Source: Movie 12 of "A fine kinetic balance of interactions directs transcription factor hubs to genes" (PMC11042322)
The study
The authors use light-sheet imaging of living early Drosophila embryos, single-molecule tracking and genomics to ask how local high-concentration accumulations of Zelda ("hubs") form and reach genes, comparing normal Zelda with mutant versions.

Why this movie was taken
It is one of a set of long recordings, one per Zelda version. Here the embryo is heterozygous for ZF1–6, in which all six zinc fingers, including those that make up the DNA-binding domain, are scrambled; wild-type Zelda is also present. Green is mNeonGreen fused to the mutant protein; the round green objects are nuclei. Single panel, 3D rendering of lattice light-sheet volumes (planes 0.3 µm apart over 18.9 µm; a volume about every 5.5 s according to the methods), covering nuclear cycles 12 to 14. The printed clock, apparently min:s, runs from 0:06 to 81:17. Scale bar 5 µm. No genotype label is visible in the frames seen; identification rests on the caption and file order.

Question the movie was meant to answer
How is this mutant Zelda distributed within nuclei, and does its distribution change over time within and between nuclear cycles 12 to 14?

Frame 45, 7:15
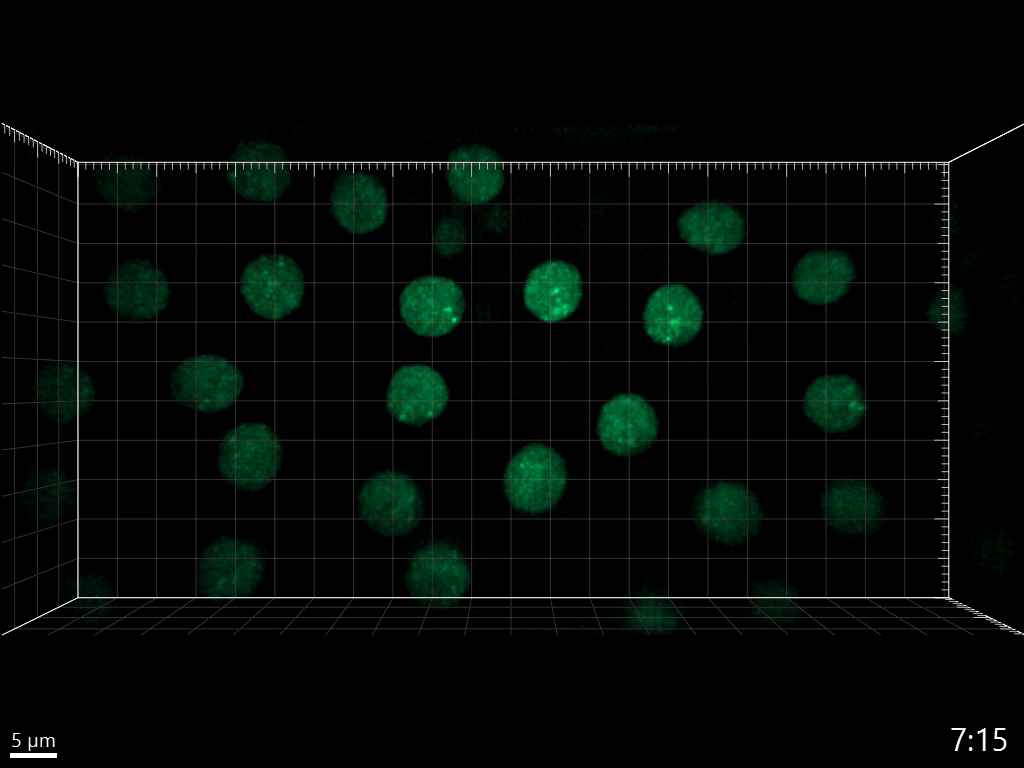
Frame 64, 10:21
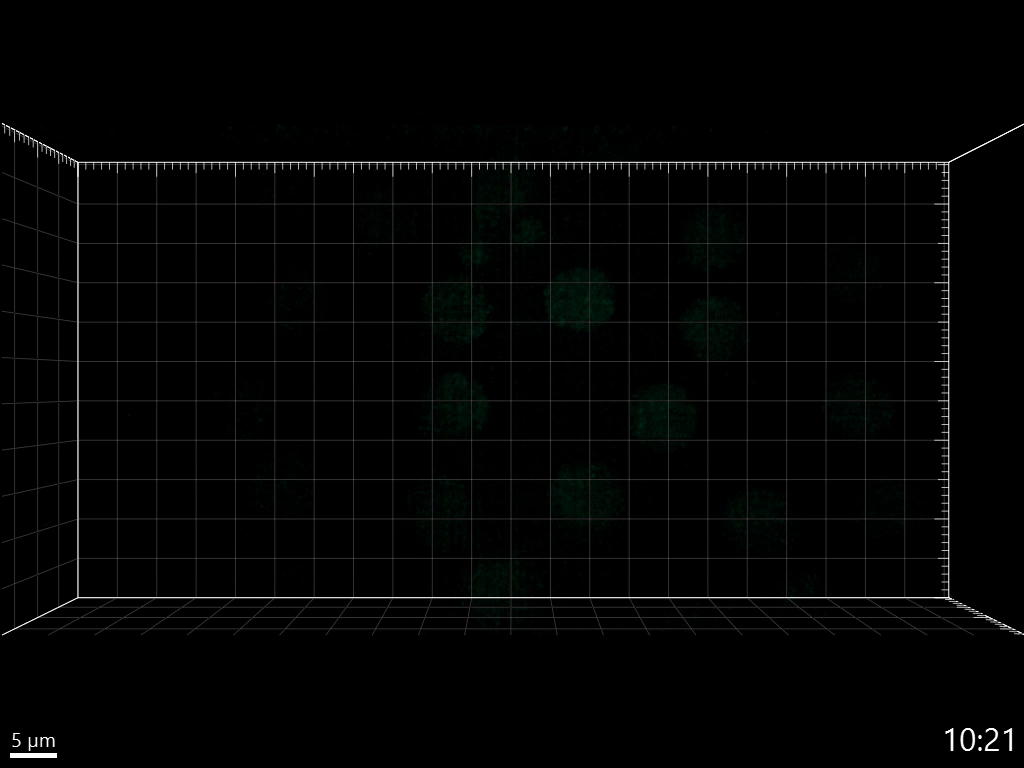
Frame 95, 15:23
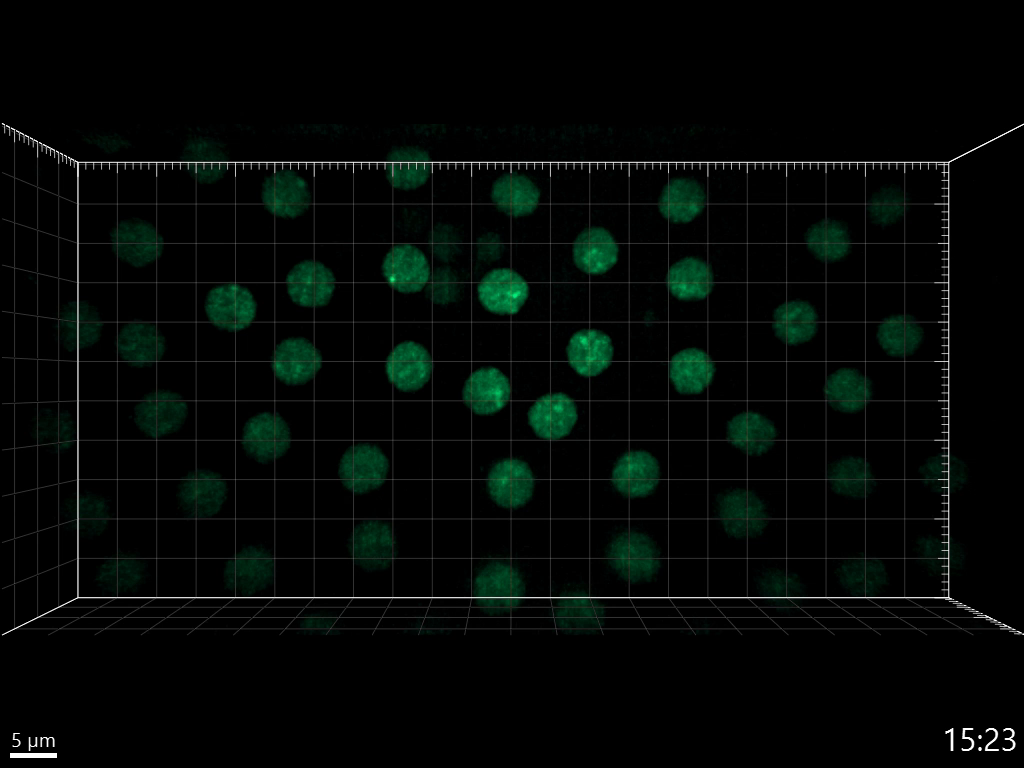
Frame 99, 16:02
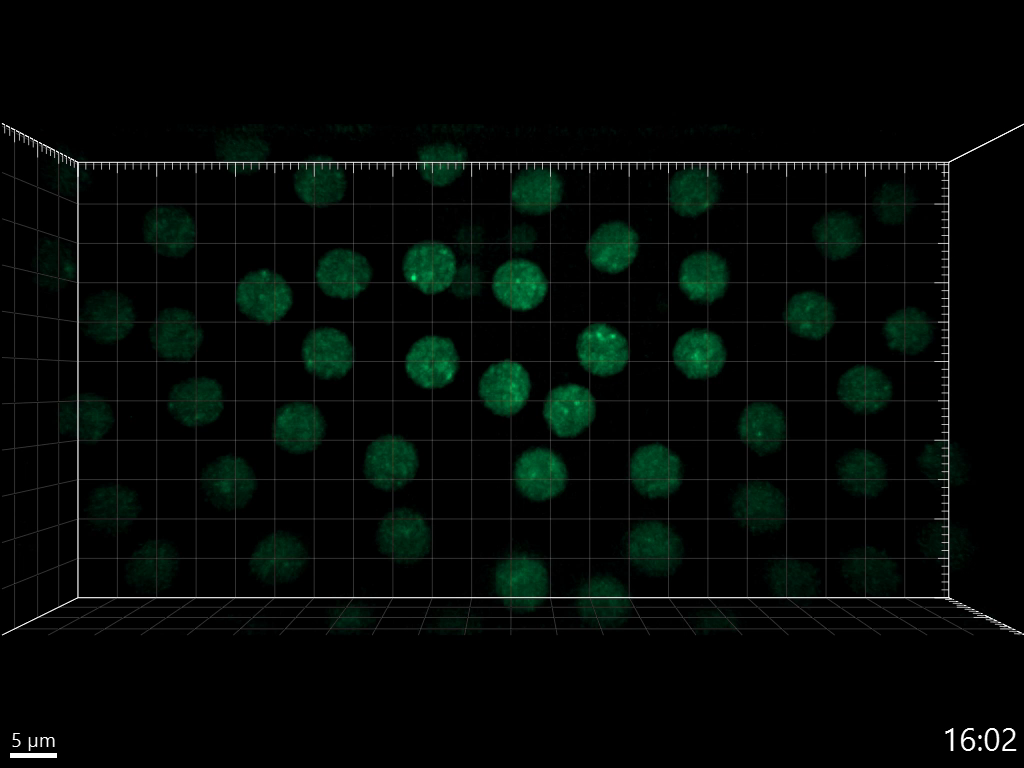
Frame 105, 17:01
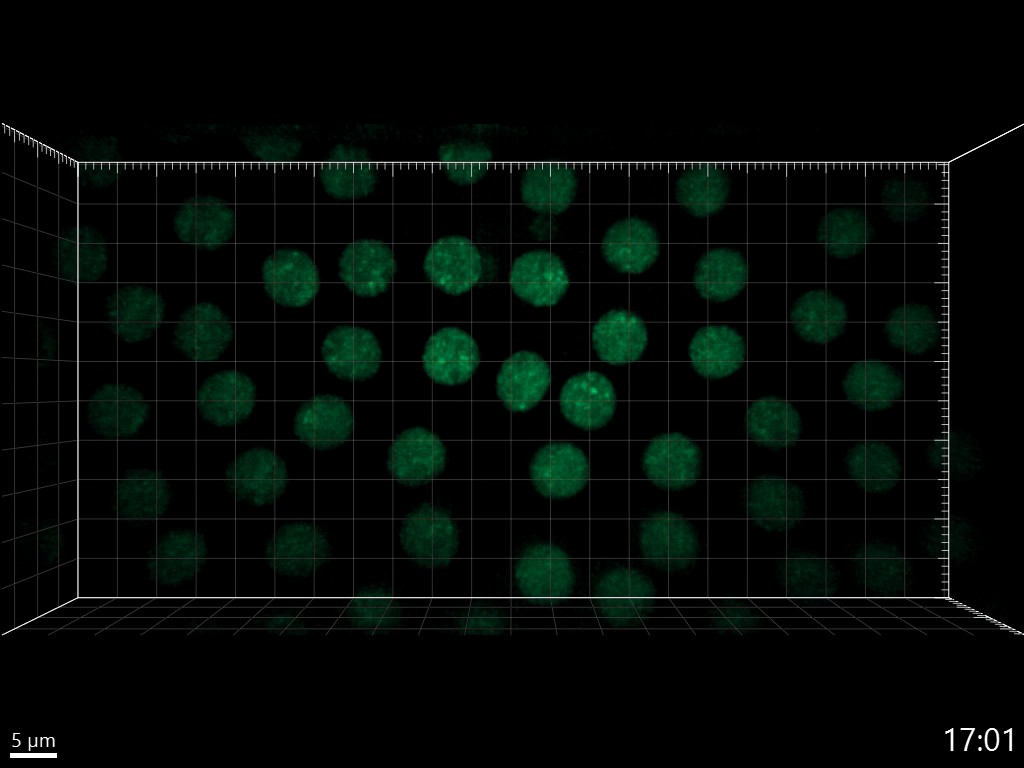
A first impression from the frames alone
The focus-bearing window of mutant Zelda lasts a few minutes and does not scale with interphase length. Seen: foci appear about one to three minutes after import becomes visible in each cycle. They last from about 5:18 to 8:53, 14:54 to 20:45, 27:06 to 33:27, and 46:28 to roughly 52:00, or about 4 to 6 minutes each time. The intervals between signal losses meanwhile lengthen from about 9 to 12 to 18 minutes, and then exceed 40. In the two short cycles the foci vanish almost at mitotic entry. In cycle 13 a near-uniform phase of about five minutes follows them, and in cycle 14 a very long one. Inference: the window seems to be timed from nuclear re-formation, as import, decondensation or early replication would be, rather than from approach to the next mitosis. Because this copy cannot read Zelda motifs, the window may expose a DNA-independent stage of hub assembly that wild-type Zelda normally extends by binding.

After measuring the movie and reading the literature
Mutant Zelda spots fade minutes after division
In one embryo followed through four nuclear cycles, spots of a Zelda protein with scrambled zinc fingers were strongest about two minutes after nuclei re-formed and lost much of their contrast by about four to six minutes, whether the cycle was short or long, without vanishing completely.

What cannot be tested comes first. These files hold no inert nuclear protein, histone or replication marker, no altered interphase, no embryo lacking wild-type Zelda and no second long ZF1-6/+ movie. The timing below is one embryo; its cause is untested.

Zelda enters nuclei as they re-form after division and gathers into brief local accumulations. The first reader proposed that foci of the finger-scrambled copy last 4-6 minutes in every cycle. In 4 of 4 cycles, noise-corrected contrast peaks 1.5-2.3 minutes after import becomes visible and falls below 60% of its own peak at 3.9, 5.2, 4.6 and 3.9 minutes. Visible interphase meanwhile grows from about 6 to more than 37 minutes. Nuclei matched for brightness are grainier early than late in all four cycles. So the near-constant timing is seen.

Several measurements cut against the stronger wording. The fall is gradual and about a third of the peak variance remains in cycles 13 and 14. The authors still segment hubs of this mutant in mid-cycle 13. When a mismatched-nucleus baseline is subtracted from the pattern shared by successive volumes, the decline is clear in cycle 11 and early cycle 13, small in cycle 12 and absent in cycle 14. In cycles 11 and 12 the fade runs into mitosis.

Other Zelda versions also peak early and decline, in 6 of 7 cycles across three movies, with slower falls in most. Whether wild type keeps a higher plateau depends on the measure: about 80% of peak by shared pattern, but 20-34% by noise-corrected squared contrast. I therefore do not claim that DNA binding sustains clustering. ZF5 and ZF5/+, also binding mutants, fade in cycle 13 no faster than wild type, which does not favour the reader's idea that binding extends the window. Recruitment by wild-type Zelda, or simple decondensation, explains the data at least as well; contrast fades as nuclei reach 85-97% of final projected area, though growth quickens in later cycles while the fade does not.

The source paper plots hub volume over interphase for wild type and ZF5, both declining, but not for ZF1-6/+. It shows ZF1-6/+ in snapshots and hub lifetimes. The nearest earlier report is that wild-type Zelda hubs are most visible at the beginning of interphases. What is left as new is the near-constant fade time for this mutant over four cycles. It is a modest new case of known behaviour.

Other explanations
1. Chromatin decondensation and nuclear growth dilute any nuclear protein's pattern. For: contrast crosses the threshold when projected area is 85-97% of final; decline occurs in all genotypes. Against as sole cause: growth time shortens 5.0, 3.7, 2.1 min over nc12-14 while fade time does not, but nc14 area is affected by crowding. The decisive NLS-only control is missing. Probability 0.35 as main cause, and overlapping with the best account.
2. Dimming, bleaching or projection through thicker nuclei. For: noise rises as signal dims, and null-subtracted contrast is flat in nc14. Against: brightness-matched decline in 4 of 4 cycles. Projection depth was not controlled. Probability 0.1.
3. DNA-independent hub-assembly stage that binding normally extends (first reader). For: all six fingers scrambled yet foci form; ZLD fades more slowly (6.6-8.9 min to 60%). Against: wild-type Zelda is present; ZF5 and ZF5/+ nc13, also DNA-binding mutants, fade as slowly or more slowly than ZLD, which does not fit loss of binding shortening the window. Probability 0.1.
4. Replication or early transcription sets the time. For: RNAPII clusters peak and decline in minutes in nc11-13. Against: alpha-amanitin only slightly enhances Zelda clustering; no marker here. Cannot tell.

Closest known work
Nearest: PMC6281682 (Dufourt 2018; passages opened): wild-type GFP-Zelda, nc11-14, 'large hubs are more visible at early cycles and at the beginning of interphases'. Left as new: the mutant protein, and a fade time measured as nearly constant over four cycles in one embryo.
PMC6307861 (Mir 2018; passages opened): hubs 'form rapidly at the exit from mitosis and are most pronounced at times when no transcription happens'. Wild type; disappearance described at prophase.
PMC10415302 (passages opened): Zelda clusters form within 60 s and remain detectable through interphase. Same onset; stresses persistence.
PMC9667882 (passages opened): RNAPII clusters appear about 2 min, peak 1-2 min later, then decline; similar timing, different protein.
PMC11042322 (source): Fig. 4B decline for ZF5 and ZLD.

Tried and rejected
- Claim that ZLD keeps about 80% of peak while this mutant does not: withdrawn as a firm claim, because two measures disagree.
- Uncorrected contrast rises again in late nc14, with pixel noise rising in parallel; not read as foci returning.
- Null-subtracted shared pattern: no decline in nc14, little in nc12. It samples few frames and the null itself varies (0.22-0.37), so it limits the claim but cannot settle it.
- Exponential fits in nc11-12: floor fitted to zero because mitosis cuts the decay; nc11-12 fade times also lie close to mitotic dimming, so nc13-14 are the informative cycles.
- First run on the comparison movies gave no output; repeated as checks. An earlier run on the main movie also gave none.

